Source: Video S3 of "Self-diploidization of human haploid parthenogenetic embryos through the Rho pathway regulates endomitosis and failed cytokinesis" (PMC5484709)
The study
The authors activate donated, in vitro matured human oocytes without sperm (calcium ionophore A23187, then puromycin) to make haploid parthenotes, which extrude the second polar body and have one pronucleus. They record them by time-lapse and ask whether, when and how haploid embryos change ploidy during preimplantation development.

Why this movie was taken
It is one of five example recordings, each illustrating a different type of cleavage behaviour scored in haploid parthenotes during the first three divisions. One embryo is shown in a single panel, in an EmbryoSlide well (label "Well 7") inside an Embryoscope incubator at 37.5 °C. The image is greyscale transmitted light with no fluorescent marker, so nuclei are seen only by their texture and outline. Images were taken every 10 min; the printed clock runs from 19.5 h to 37.7 h (its zero point is not stated). No scale bar is given.

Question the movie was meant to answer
How do the nucleus and the cell outline of this embryo behave over the recorded period, and when do any changes occur?

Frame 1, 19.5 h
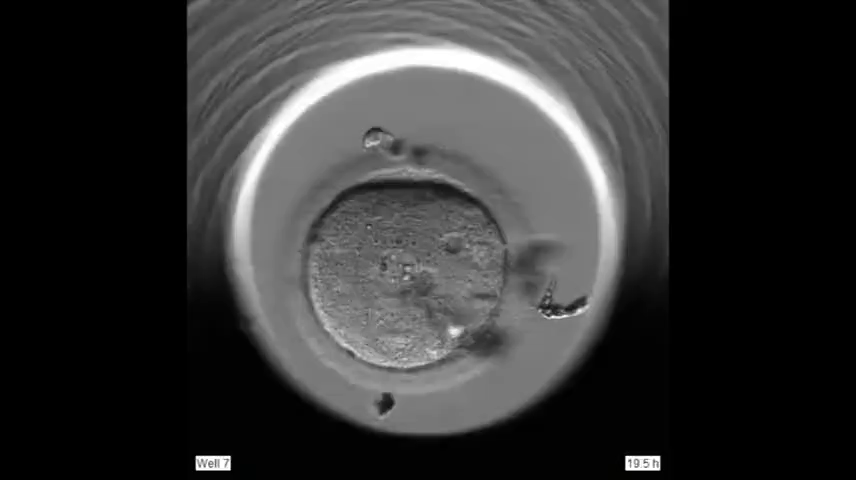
This is a human egg that has started development without sperm. The ionophore imitates the fertilising calcium signal and puromycin blocks protein synthesis, so cyclin B and other meiosis-sustaining proteins decline and the egg leaves metaphase II. Having expelled half its sister chromatids into the second polar body, it keeps one haploid set in a single pronucleus. Normally this nucleus replicates its DNA, its envelope breaks down, a spindle separates the chromatids, and an actomyosin ring cuts the cell in two. Human sperm usually bring the centrioles, so a parthenote must probably organise its spindle poles from maternal material. If chromosomes replicate but the cell fails to divide, a haploid embryo can become diploid, so the test is whether nuclear and cell division stay coupled.

At 19.5 h the embryo is one nearly round cell inside its zona pellucida, with granular cytoplasm and no cleavage furrow, so cytokinesis has not begun. A cluster of small refractile and dark bodies near the cell centre probably marks the pronucleus and its nucleolar precursors, which would mean interphase, but without a DNA marker and with no crisp envelope visible this is tentative. Neither the polar bodies nor the ploidy can be established from this frame.

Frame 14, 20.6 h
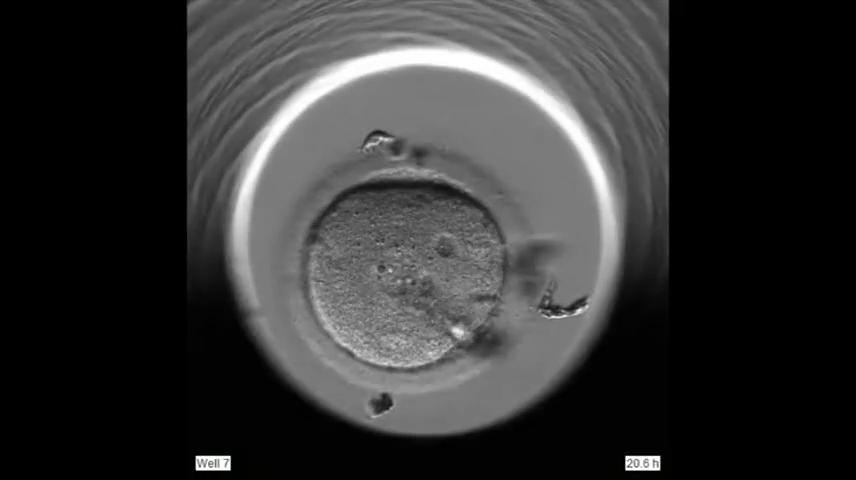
The embryo is still one uncleaved cell at 20.6 h. Its outline keeps the same size and curvature, with no furrow, so no contractile ring is visibly pulling on the cortex. The interior is slowly mobile: the small bodies in the central cluster change their spacing, the brighter ones settling into a looser group, and a separate round body nearer the cortex drifts slightly inward. Cytoplasmic streaming or motor transport along microtubules could produce such short, gradual shifts.

If the cluster does mark the pronucleus, its loosening could mean nucleolar precursors moving inside an intact nucleus, or organelles around it being rearranged. It could also be an early sign of envelope breakdown, but the nuclear boundary was never crisp and the fine texture varies with compression, so breakdown cannot be called. The round body, much smaller than a usual human pronucleus, is probably a vacuole or inclusion, though a small extra nucleus cannot be excluded.

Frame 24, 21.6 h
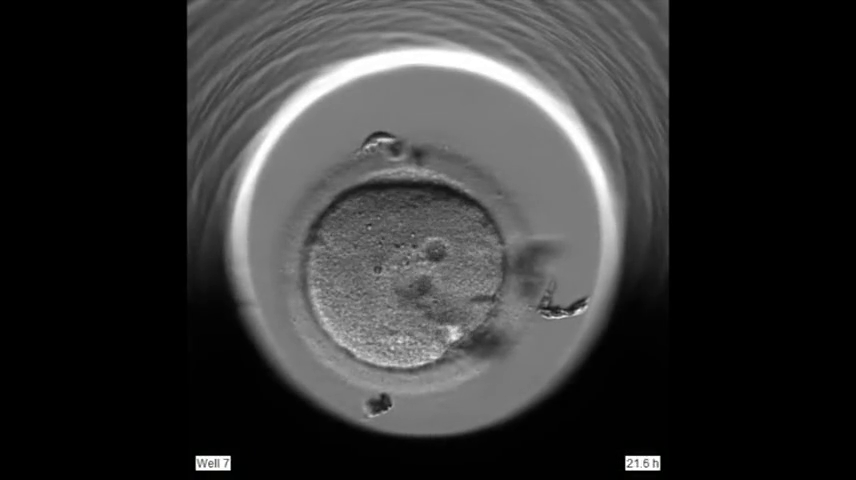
The embryo is probably still in interphase with an intact pronucleus for most of this hour. Between about 20.8 and 21.3 h, a faint round boundary encloses the small bright bodies near the cell centre, as expected of a nuclear envelope around nucleolar precursors. This weakens the earlier suggestion that the loosening cluster marked envelope breakdown.

The bodies shift away from the darker cytoplasmic patch and form a looser row, while the separate round body continues its slow drift inward, now lying beside them. Microtubule motors, which centre pronuclei in other zygotes, could draw both inward, but streaming could do the same, and the round body's identity remains open.

By 21.6 h the boundary is hard to trace and fewer bright bodies stand out. The envelope could be starting to disassemble as CDK1 activity rises, or the nucleus may have moved out of focus; one frame cannot decide. The cell outline is unchanged, so cytokinesis has not begun.

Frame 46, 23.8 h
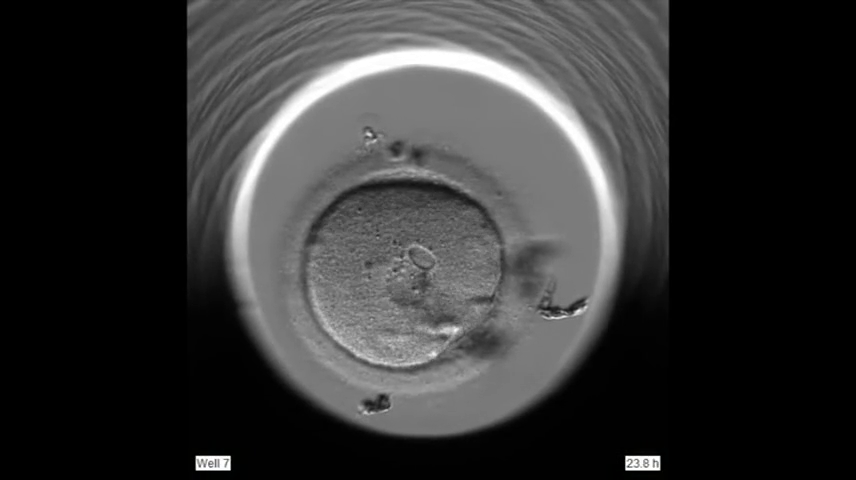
The embryo is still in interphase, with an intact pronucleus. From about 22.3 h a faint round boundary, nearly a quarter of the cell's width, is visible again near the cell centre, so its fading at 21.6 h was probably a focus change and not envelope breakdown. Bright bodies first line the edge nearest the separate round body, then by 23.1 h lie more scattered across the nuclear area. If they are nucleolar precursors, they are probably moving with chromatin inside the nucleus, though organelles lying over it could look the same.

The separate body, about half as wide as the pronucleus, keeps edging inward until it abuts it, gains a sharper rim, and is still round at 23.5 h before turning oval by 23.8 h. Its smooth interior shows no nucleolar precursors, favouring a vacuole or smooth-ER disc over a second nucleus. Squeezing by moving cytoplasm, or tilting of a flattened body, could explain the oval. No furrow has formed.

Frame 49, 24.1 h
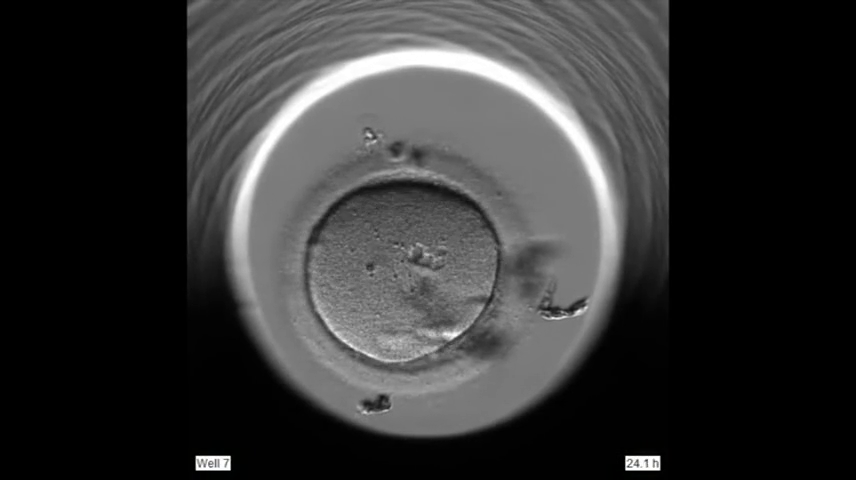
The embryo is probably entering its first mitosis, with the pronuclear envelope breaking down between 24.0 and 24.1 h. At 24.0 h the bright bodies still cluster within the faint nuclear area; ten minutes later both the bodies and the boundary are lost. A similar fading at 21.6 h proved reversible, so persistence must confirm this, but now other changes accompany it. Rising CDK1 activity would phosphorylate lamins and nuclear pore proteins, opening the envelope, while nucleolar precursors disperse as chromosomes condense.

The neighbouring oval body changes first, becoming angular at 24.0 h and then a ragged, lobed cluster. Such fragmentation fits a membrane compartment remodelled at mitotic entry, such as a smooth-ER disc, better than a simple fluid vacuole, although a collapsing vacuole or a second small nucleus breaking down remains possible.

The cell also narrows by about 3% from 23.8 h, starting at 24.0 h while the nucleus is still visible. The cortex moves inward around most of its length, least beneath the dark crescent, and its rim sharpens, as expected if cortical actomyosin tension is rising. No furrow is visible.

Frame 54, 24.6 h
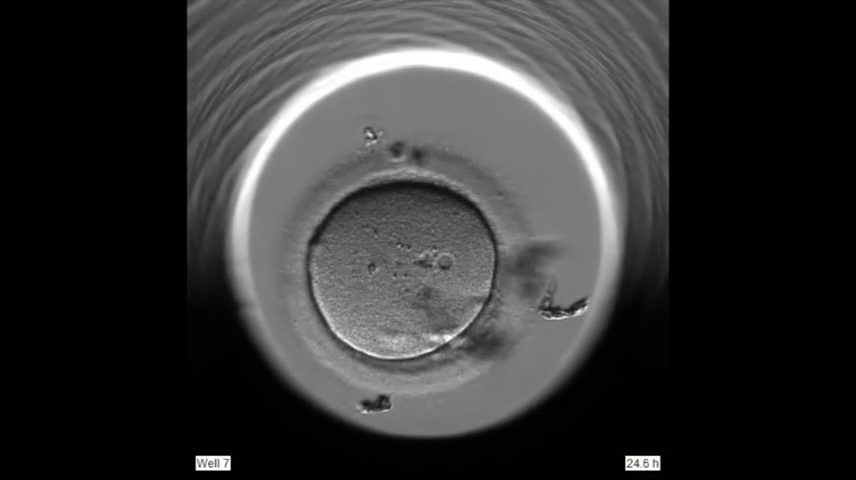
The embryo has probably remained in mitosis since its envelope broke down. Neither the large faint pronuclear boundary nor its bright bodies return in the half hour after 24.1 h, a longer absence than the gap at 21.6 h. Scattered small dark granules remain around the former nuclear area, but chromosomes and spindle cannot be resolved.

The lobed cluster contracts by 24.3 h, and by 24.5 h a smooth, sharply rimmed sphere stands on its cortical side, less than a tenth of the cell's width, persisting slightly smaller at 24.6 h. Lobes fusing and rounding up under membrane tension would explain this, so the earlier preference for a fragmenting smooth-ER disc is weakened in favour of a vacuole. A sphere drifting into focus, or a micronucleus, remains possible; its size and sudden appearance argue against a reformed pronucleus.

The cell also becomes slightly smaller in outline and rounder, consistent with rising actomyosin tension during mitotic rounding. No furrow has formed.

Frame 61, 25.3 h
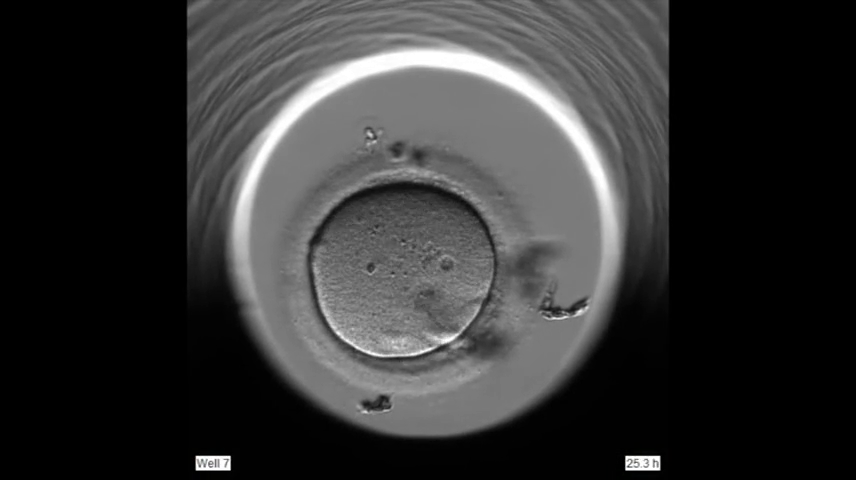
The embryo is probably still in its first mitosis, about 1.2 h after the envelope was lost. No pronuclear boundary has re-formed and no furrow has appeared. In fertilised human zygotes the first cleavage follows pronuclear fading by about 2.4 h on average (PMC4074839), so this is not yet a delay.

The lobed remnant beside the smooth sphere loosens between 24.8 and 25.1 h into a string of small granules running from the sphere back toward the cell centre. These lobes therefore seem to disperse instead of fusing with the sphere, as I had suggested. Mitotic fragmentation of membranes, or motors and flow pulling vesicles apart, could do this. The sphere holds its place, ending slightly smaller with a softer rim, which fits a persistent vacuole but does not exclude a small nucleus.

The sparsely granular area between the string and the dark specks opposite could be where a spindle excludes organelles, but that is a guess. The cell keeps rounding up: it narrows by another 2% and is now about 7% narrower than at 23.8 h, so the cortical contraction that began at envelope breakdown is sustained.

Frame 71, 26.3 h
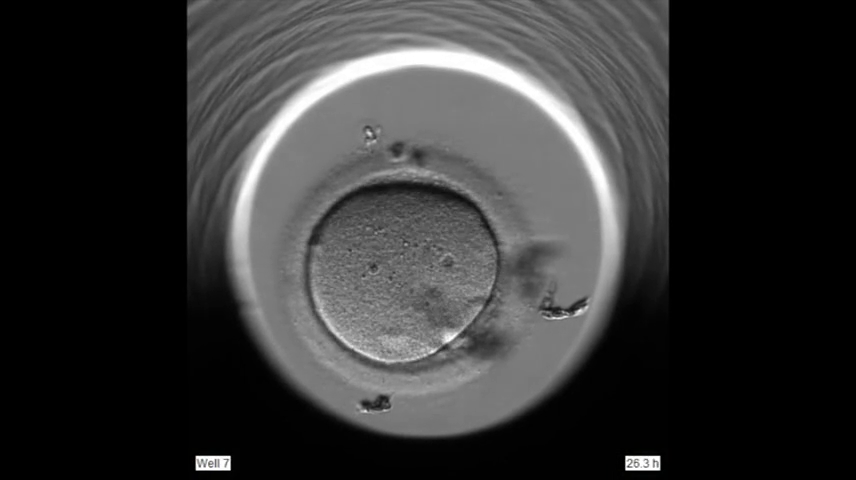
The embryo probably stays in mitosis for most of this hour, then abruptly relaxes its cortex, perhaps as mitosis ends. Its outline holds steady to 26.1 h, but by 26.3 h the cell is a few per cent wider and less evenly round, bulging along the side opposite the dark crescent while the side near the dark patch stays flatter. This reverses the earlier tightening. Falling CDK1 activity at anaphase lowers cortical tension in other cells, and a softer cell would spread without gaining volume. Early polar relaxation before a furrow could look the same, as could a change in cell orientation.

About 2.2 h after envelope breakdown, cleavage would be due in a typical fertilised zygote, yet no furrow is visible, nor any re-formed pronucleus. The granules spread further apart, consistent with continued cytoplasmic mixing, while the small sphere persists and ends smaller, which still favours a vacuole. One frame of relaxation cannot establish mitotic exit.

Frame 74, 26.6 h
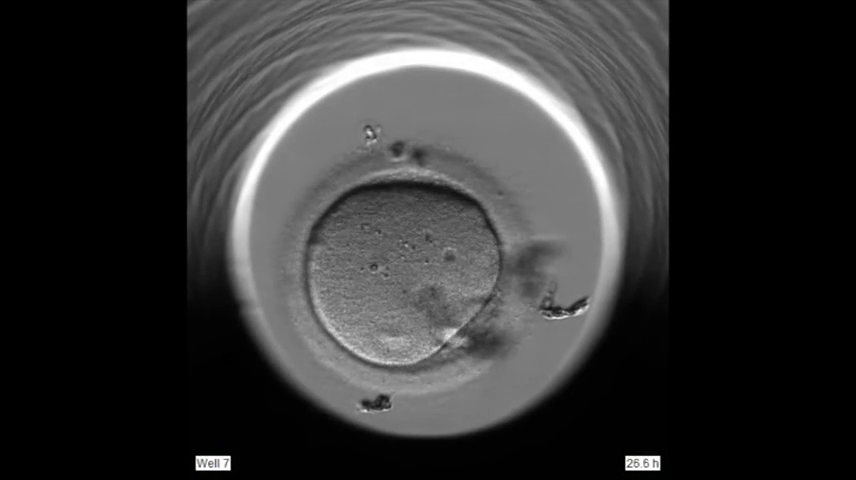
The embryo's cortex keeps relaxing, which supports the idea that it is leaving mitosis. The widening first seen at 26.3 h continues over the next two frames instead of reversing, the rim loses its mitotic sharpness, and the cell spreads on most sides. As it spreads it becomes less evenly round: blunt corners appear at the crescent's ends and the side near the dark patch becomes nearly straight. The corners and the flat cap beneath the crescent resemble the outline the cell had before 24.0 h, so the simplest reading is that falling CDK1 activity lowers cortical tension and a soft cell settles back into its flattened interphase shape. The straight side is new and could come from material lying against the cell.

RhoA-driven contraction of some stretches at anaphase could also give an uneven cortex, but none of them turns inward and cytokinesis has not visibly begun.

No pronucleus has re-formed. The small granules shift only slightly, and the persistent sphere's rim softens, so neither shows whether chromosomes have separated.

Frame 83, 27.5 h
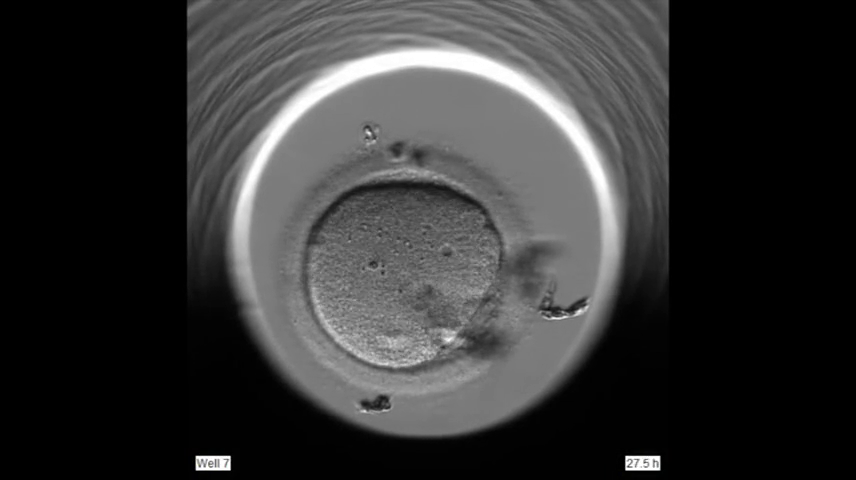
The embryo finishes relaxing without dividing. Its width levels off by about 27.0 h and most of the cortex is back where it lay before mitosis, so the shape change at 26.3–26.6 h was a smooth return toward the interphase outline, not a contraction that started and faded. Only the flank between the crescent and the dark patch stays drawn in by a few per cent, and the nearly straight edge beside the patch remains. My hint that regional RhoA-driven contraction was at work is therefore weakened, although a cytokinetic signal too weak to bend the cortex cannot be excluded.

A small notch-like irregularity is visible near one end of the crescent by about 27.1 h, but it stays shallow and is not an advancing furrow.

No pronucleus is visible about 3.4 h after the presumed envelope breakdown. A sibling haploid parthenote that cleaved normally in this study began to change shape 3.0 to 3.4 h after losing its pronucleus, so division should have started by now. Sustained loss of the mitotic rounded shape favours exit without cytokinesis over arrest, but only a re-formed nucleus would settle it. The granules drift slightly, and the small sphere persists without enlarging, again favouring a vacuole.

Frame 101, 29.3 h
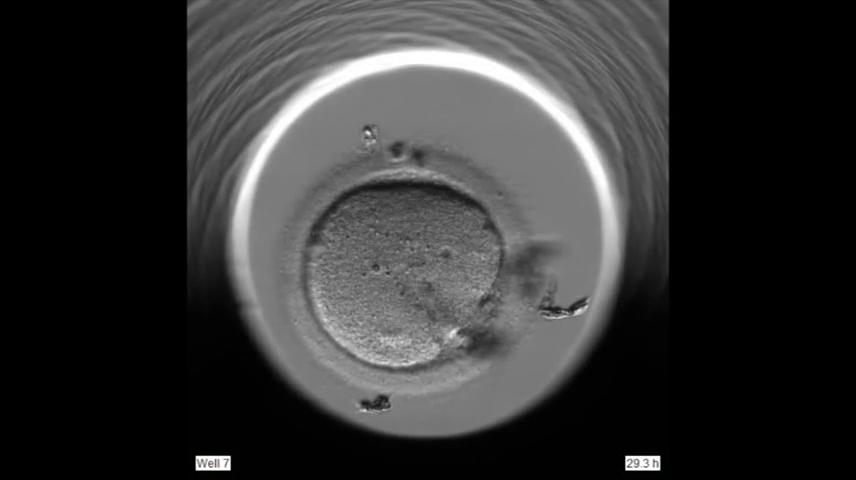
The embryo remains one uncleaved cell about 5.2 h after its presumed envelope breakdown, so division is now clearly late: a sibling haploid parthenote in this study was already elongating to divide 3.0 to 3.4 h after losing its pronucleus. Its outline barely changes and keeps the relaxed interphase shape, and the small cortical irregularities at the ends of the dark crescent stay shallow and do not advance as a furrow.

A spindle-checkpoint arrest should keep the cell in its rounded mitotic state, so the relaxed cortex points more to exit from mitosis without cytokinesis. A first hint of nuclear re-formation appears between about 28.2 and 28.7 h, when a faint ring roughly a twelfth of the cell's width lies near the cell centre, where it was absent at 27.5 h. It could be a small new nucleus about two hours after the cortex relaxed, but it is barely above the cytoplasmic texture and could be a vesicle.

By 29.3 h a few fine bodies lie closer together around this place. No complete boundary encloses them. The small sphere scarcely moves or grows, still favouring a vacuole.

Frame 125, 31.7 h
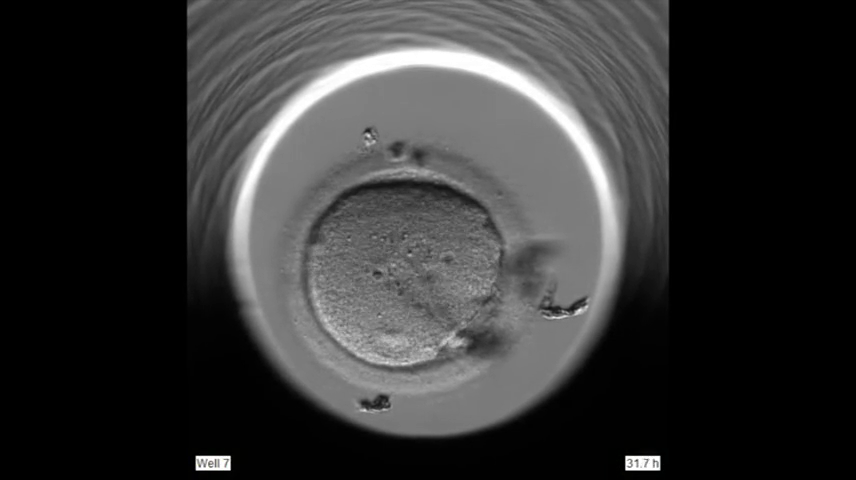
The embryo is still one undivided cell about 7.6 h after its presumed envelope breakdown, and nuclei are probably re-forming in it. From about 30.5 h a finely textured, rounded area with a few dark and bright spots develops beside the small sphere, where granules had been strung out. By 31.2 to 31.7 h a second rounded area lies next to it, on the side away from the sphere. Each is roughly an eighth of the cell's width, and each has the shading of the original pronucleus, brighter along the edge toward the dark crescent and darker along the opposite edge. Two small nuclei side by side would mean that chromosomes were divided, or at least scattered into two groups, without an actomyosin ring separating the cell.

This favours mitotic exit without cytokinesis over continued arrest. The rims are faint and incomplete, so granules gathered by dynein around organelle-poor cytoplasm remain an alternative.

The cortex flattens slightly near the dark patch by 31.7 h, without any inward furrow. The sphere stays small and nearly fixed, still favouring a vacuole. Ploidy cannot be judged.

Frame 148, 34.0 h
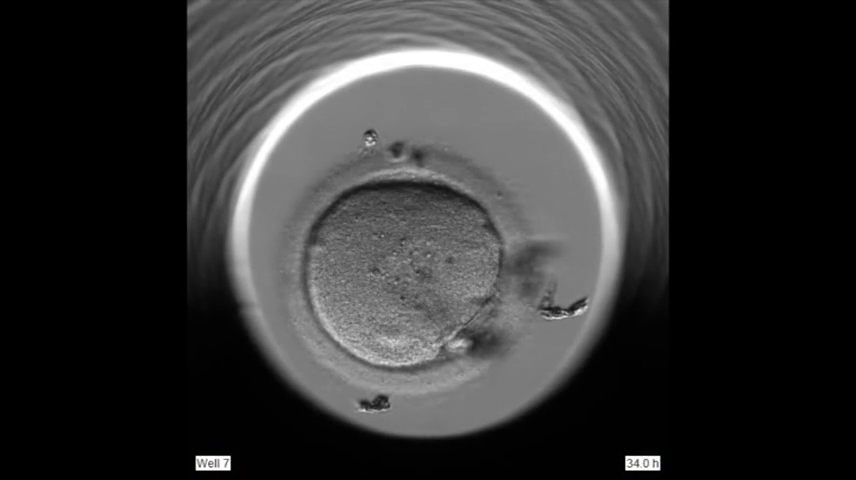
The embryo stays one undivided cell, now about 9.9 h after its presumed envelope breakdown, and the two rounded areas described at 31.7 h persist side by side. At 32.0 to 32.5 h the one beside the small sphere shows a nearly closed rim around a pair of spots; both then become harder to outline, with fine bodies shifting inside them, until 34.0 h. Persistence in the same two places for over two hours is what re-formed nuclei would do, and chance groups of drifting granules less so. The embryo is therefore probably in a second interphase with two nuclei in one cytoplasm, after segregating or scattering its chromosomes without cytokinesis. Without a DNA marker, and with rims this faint, the count of two is still tentative.

The cortex beside the dark patch becomes straighter and more sharply defined from about 32 h, but it does not fold inward. This looks like local cortical tension or pressure from neighbouring material, not a contractile ring. The sphere neither grows nor moves appreciably, still favouring a vacuole.

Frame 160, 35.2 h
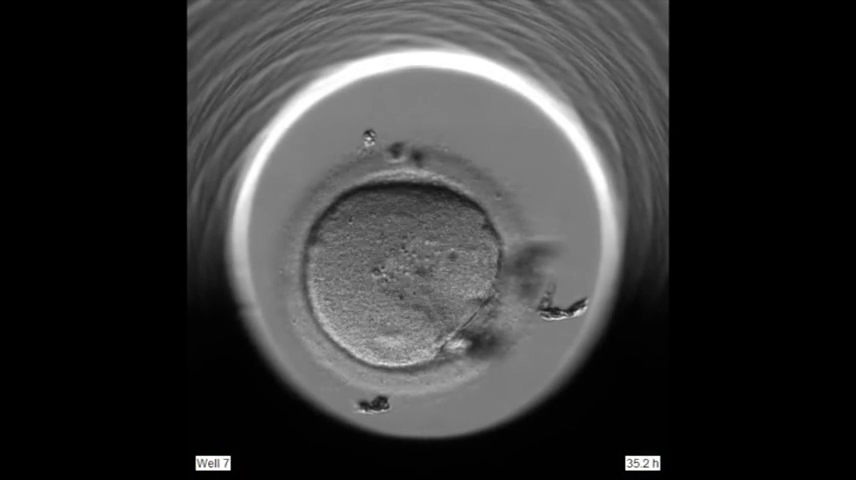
The embryo remains a single undivided cell about 11.1 h after its presumed envelope breakdown, with its cortex stable and no furrow. The straight edge beside the dark patch neither folds inward nor relaxes, so whatever holds it flat is steady and does not act like a contractile ring.

The two probable nuclei become easier to see. At 34.7 to 34.8 h the one farther from the small sphere shows a faint circular rim, about a sixth of the cell's width, with several spots inside, and the one beside the sphere carries a row of fine bright bodies along its edge toward the crescent. The bodies resemble those of the original pronucleus, so nucleolar precursors are the likely identity, although organelles lying over the nuclei could look the same. Two nuclei with their own precursors fit mitotic exit without cytokinesis and argue against prolonged arrest.

If each nucleus received one chromosome set, the cell now holds two sets in two haploid nuclei; unequal segregation would look the same, and DNA content is not shown.

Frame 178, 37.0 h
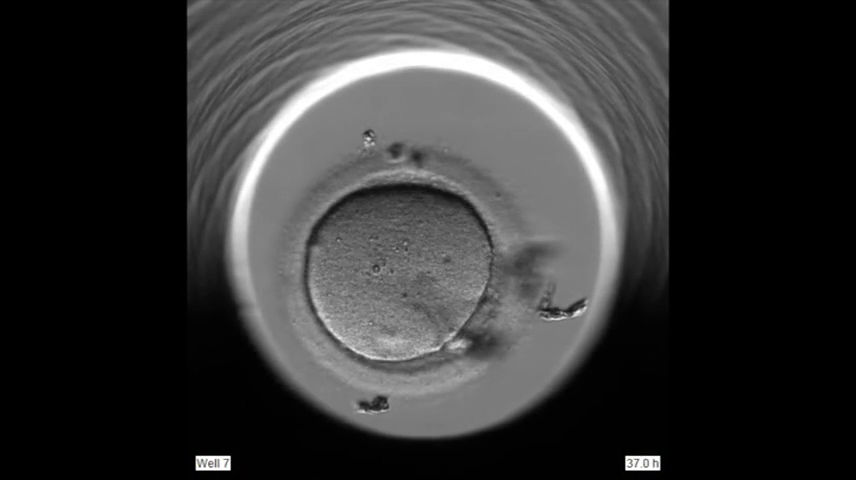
The embryo is probably entering a second mitosis without having divided after the first. Bright bodies stay prominent to 35.8 h in two groups: a row along the edge of the nuclear area beside the small sphere, whose faint rim now spans about a sixth of the cell, and a cluster in the neighbouring area. They thin out from 36.0 h, yet the shading of both areas remains until about 36.8 h. By 37.0 h bodies and outlines are largely lost together, as two nuclei sharing one cytoplasm, and so one CDK1 signal, would break down.

In the same ten minutes, 36.8 to 37.0 h, the cell narrows by about 4%, its rim sharpens, and the straight edge beside the dark patch starts to round, so that flatness was not fixed. Loss of nuclear structure with cortical tightening repeats the sequence at 24.1 h. The roughly 13 h interval suits a full cell cycle, making continuous mitotic arrest unlikely.

The undivided cell would already hold two chromosome sets, and a shared spindle could now join them, making it diploid, but no DNA is resolved and the contraction rests on one frame. The sphere persists, still favouring a vacuole.

